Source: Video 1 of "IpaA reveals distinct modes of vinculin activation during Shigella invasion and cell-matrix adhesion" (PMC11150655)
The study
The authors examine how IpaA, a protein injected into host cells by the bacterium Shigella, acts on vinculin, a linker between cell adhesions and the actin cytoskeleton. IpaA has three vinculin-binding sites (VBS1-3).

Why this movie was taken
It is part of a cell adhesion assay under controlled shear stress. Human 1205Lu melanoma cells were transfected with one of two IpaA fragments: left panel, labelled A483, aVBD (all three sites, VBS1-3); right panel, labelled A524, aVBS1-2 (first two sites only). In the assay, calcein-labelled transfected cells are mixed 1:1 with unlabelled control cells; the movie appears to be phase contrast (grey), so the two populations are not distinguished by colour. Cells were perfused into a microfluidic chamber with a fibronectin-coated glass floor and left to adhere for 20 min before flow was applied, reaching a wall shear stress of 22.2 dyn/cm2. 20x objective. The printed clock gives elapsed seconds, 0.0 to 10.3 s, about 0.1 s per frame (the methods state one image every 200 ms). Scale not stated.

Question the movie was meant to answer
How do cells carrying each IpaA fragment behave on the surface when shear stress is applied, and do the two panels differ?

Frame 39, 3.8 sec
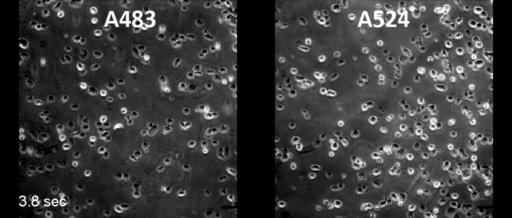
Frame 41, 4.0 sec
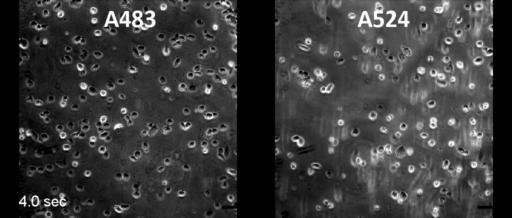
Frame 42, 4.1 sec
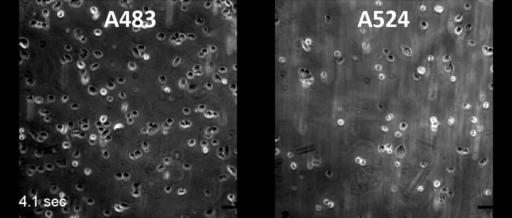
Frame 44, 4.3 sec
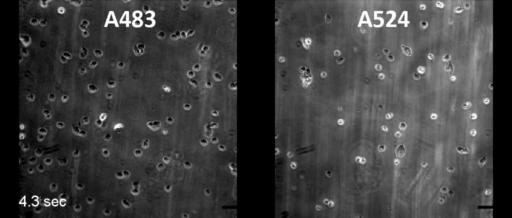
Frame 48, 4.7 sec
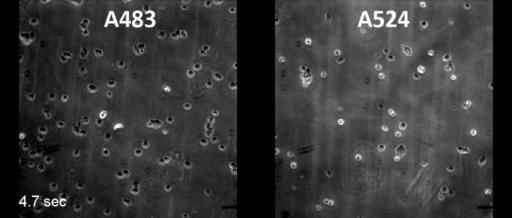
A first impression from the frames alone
A483 population keeps about twice the fraction of cells through the wave, which given the 1:1 control mix implies a very strong effect or unequal shear. Seen: relative to 3.9 s, a little over half of the A483 cells remain against a little over a quarter of the A524 cells, and the gap opens within a few tenths of a second. Inference: if about half the cells in each field are untransfected controls, and if A524 has no effect and controls behave alike in both fields, the A483-carrying cells would need to survive at roughly 80% to give this total. VBS3 would then make young adhesions much stronger rather than slightly stronger. If that is implausible, shear or attachment must have differed between the recordings. Because the gap opens so fast, any strengthening was probably present before the sharp load, as expected if IpaA opens vinculin without talin stretching.

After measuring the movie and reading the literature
Twofold panel gap mixes biology and unequal flow
When the flow surged, 56 of 119 tracked cells stayed on in the A483 (three-site fragment) field against 37 of 146 in the A524 (two-site) field, but the A483 field had already been in gentle flow for about three seconds and the A524 field for only about one, so this single pair of recordings cannot show how strong the protein effect is.

What decides the claim cannot be measured here: the movie has no label for carriers, no shear reading and one recording per construct.

What is seen is solid in direction. From just before the surge to about 1 s later, 56 of 119 tracked cells stay in the A483 field and 37 of 146 in the A524 field. Other counters give ratios from 1.5 to about 2.6, always favouring A483. The gap opens within about 0.3 s.

The first reader offered two readings: carriers surviving near 80%, or unequal shear or attachment. One inequality is visible. A483 cells begin to creep at frames 8-13; A524 cells do not move until about frame 31. Gentle flow lasted about 3.3 s in one field and 1 s in the other. Whether this matters is unresolved. Tracking from frame 1 gives ratios of 1.2, 1.6 or 2.1 depending on threshold, while whole-field counts, refilled by arriving cells, stay near 2.4. Arrivals held about as well as still residents (16/34 and 18/38). Among cells that had not moved the difference is small, 18/38 against 30/84, p = 0.24. Density, which I first suspected, is not the cause: at equal neighbour number A483 still does better (32/69 vs 12/45).

The source paper already reports the same-chamber control: enrichment 1.7 for aVBD and 0.9 for aVBS1-2. With equal controls and a 1:1 mix this predicts a panel ratio of 1.42. Most counters exceed it, site matching barely does, and the most extreme replicates in Fig 6C would predict 2.1. A pure construct effect therefore remains possible.

Fig 6B as printed, 31/44 aVBD against 10/38 controls, resembles the reader's strong case. But four markers at identical positions are red before and green after. Exact matches scored by first colour give 23/44 and 12/38, ratio 1.66. I read the markers by eye and cannot say which colour is right.

I favour a moderate, published adhesion gain widened by recording differences (60%), over a construct effect alone (30%) or recording differences alone (10%). The fast gap shows that adhesion differed before the surge; it does not test talin stretching. Nothing here is new biology. What remains is a caution: the two panels were not loaded alike, so their ratio should not be read as effect size. The calcein images and flow-rate record would settle it.

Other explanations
1) Construct effect alone, controls identical (about 30%). FOR: counters with the lowest ratios (1.5-1.6) nearly meet the published 1.42; the most extreme replicates in Fig 6C (about 2.3 and 0.55, read off the plot) predict 2.1; Fig 6B as printed has aVBD 31/44 and control 10/38 kept, near the reader's 80% / 27%; density-matched cells still differ. AGAINST: Fig 6B is one chosen field, and four markers at exactly the same positions are red before and green after; exact position matches scored by first colour give 23/44 vs 12/38, ratio 1.66. Equal controls would need carrier survival of 0.63-0.95. Flow history was not equal.
2) Recording differences alone in these two fields (about 10%). FOR: N = 1 per construct, unequal pre-flow, still residents not significantly different (18/38 vs 30/84). AGAINST: authors' same-chamber enrichment differs between constructs (Fig 6C, N = 4).
3) Density or clump collisions: tested and not supported; equal-neighbour comparison keeps the gap. The tile comparison alone (0.45 sparse vs 0.25 dense in A524) had suggested it.
4) Counting artefact: not supported; two detectors, tracking and site matching agree in direction, null match 0-10%.
5) Strengthening set before load without talin stretching: cannot tell. The speed shows only that adhesion differed before the surge, after 20 min on fibronectin and seconds of weak flow; no test of talin exists here.

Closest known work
Nearest: PMC11150655 (opened, the source): same assay, same direction, as labelled/unlabelled enrichment. What is left is only a caution about this movie: unequal pre-flow, panel survival counts, the consistency calculation and the Fig 6B colour mismatch. PMC8009661 (passages opened): talin and vinculin pre-complex without tension and this is needed for nascent adhesion maturation; no IpaA, no detachment. PMC4094514 (passages opened): heterogeneous, condition-dependent detachment under shear; spread cells, no vinculin ligand. Abstracts only: PMC7039207 and PMC10354202 (talin-vinculin association), PMC6001692 (TarP sites active without force). Valencia-Gallardo et al 2023, cited by the source for strong adhesion without mechanotransduction, was not found in the searchable set and was not read.

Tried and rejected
Matching Fig 6B points to A483 survivors to recover identity: no better than random. Comparing surge speed by streak length: streaks span the field within one or two frames in both panels, so shear cannot be compared. Phase brightness as spreading proxy: dark 0.55 vs bright 0.32 in A483 but 0.20 vs 0.25 in A524, inconsistent and confounded by illumination. Density as cause: not supported after neighbour matching. My earlier firm statement that counting from frame 1 cuts the ratio to 1.6 is withdrawn as firm: it depends on the tracking threshold (1.2-2.1) and is not seen in whole-field counts (2.4). A check returned no output, rerun as a check. A check stopped part way through A524, completed from frame 30 in a check.

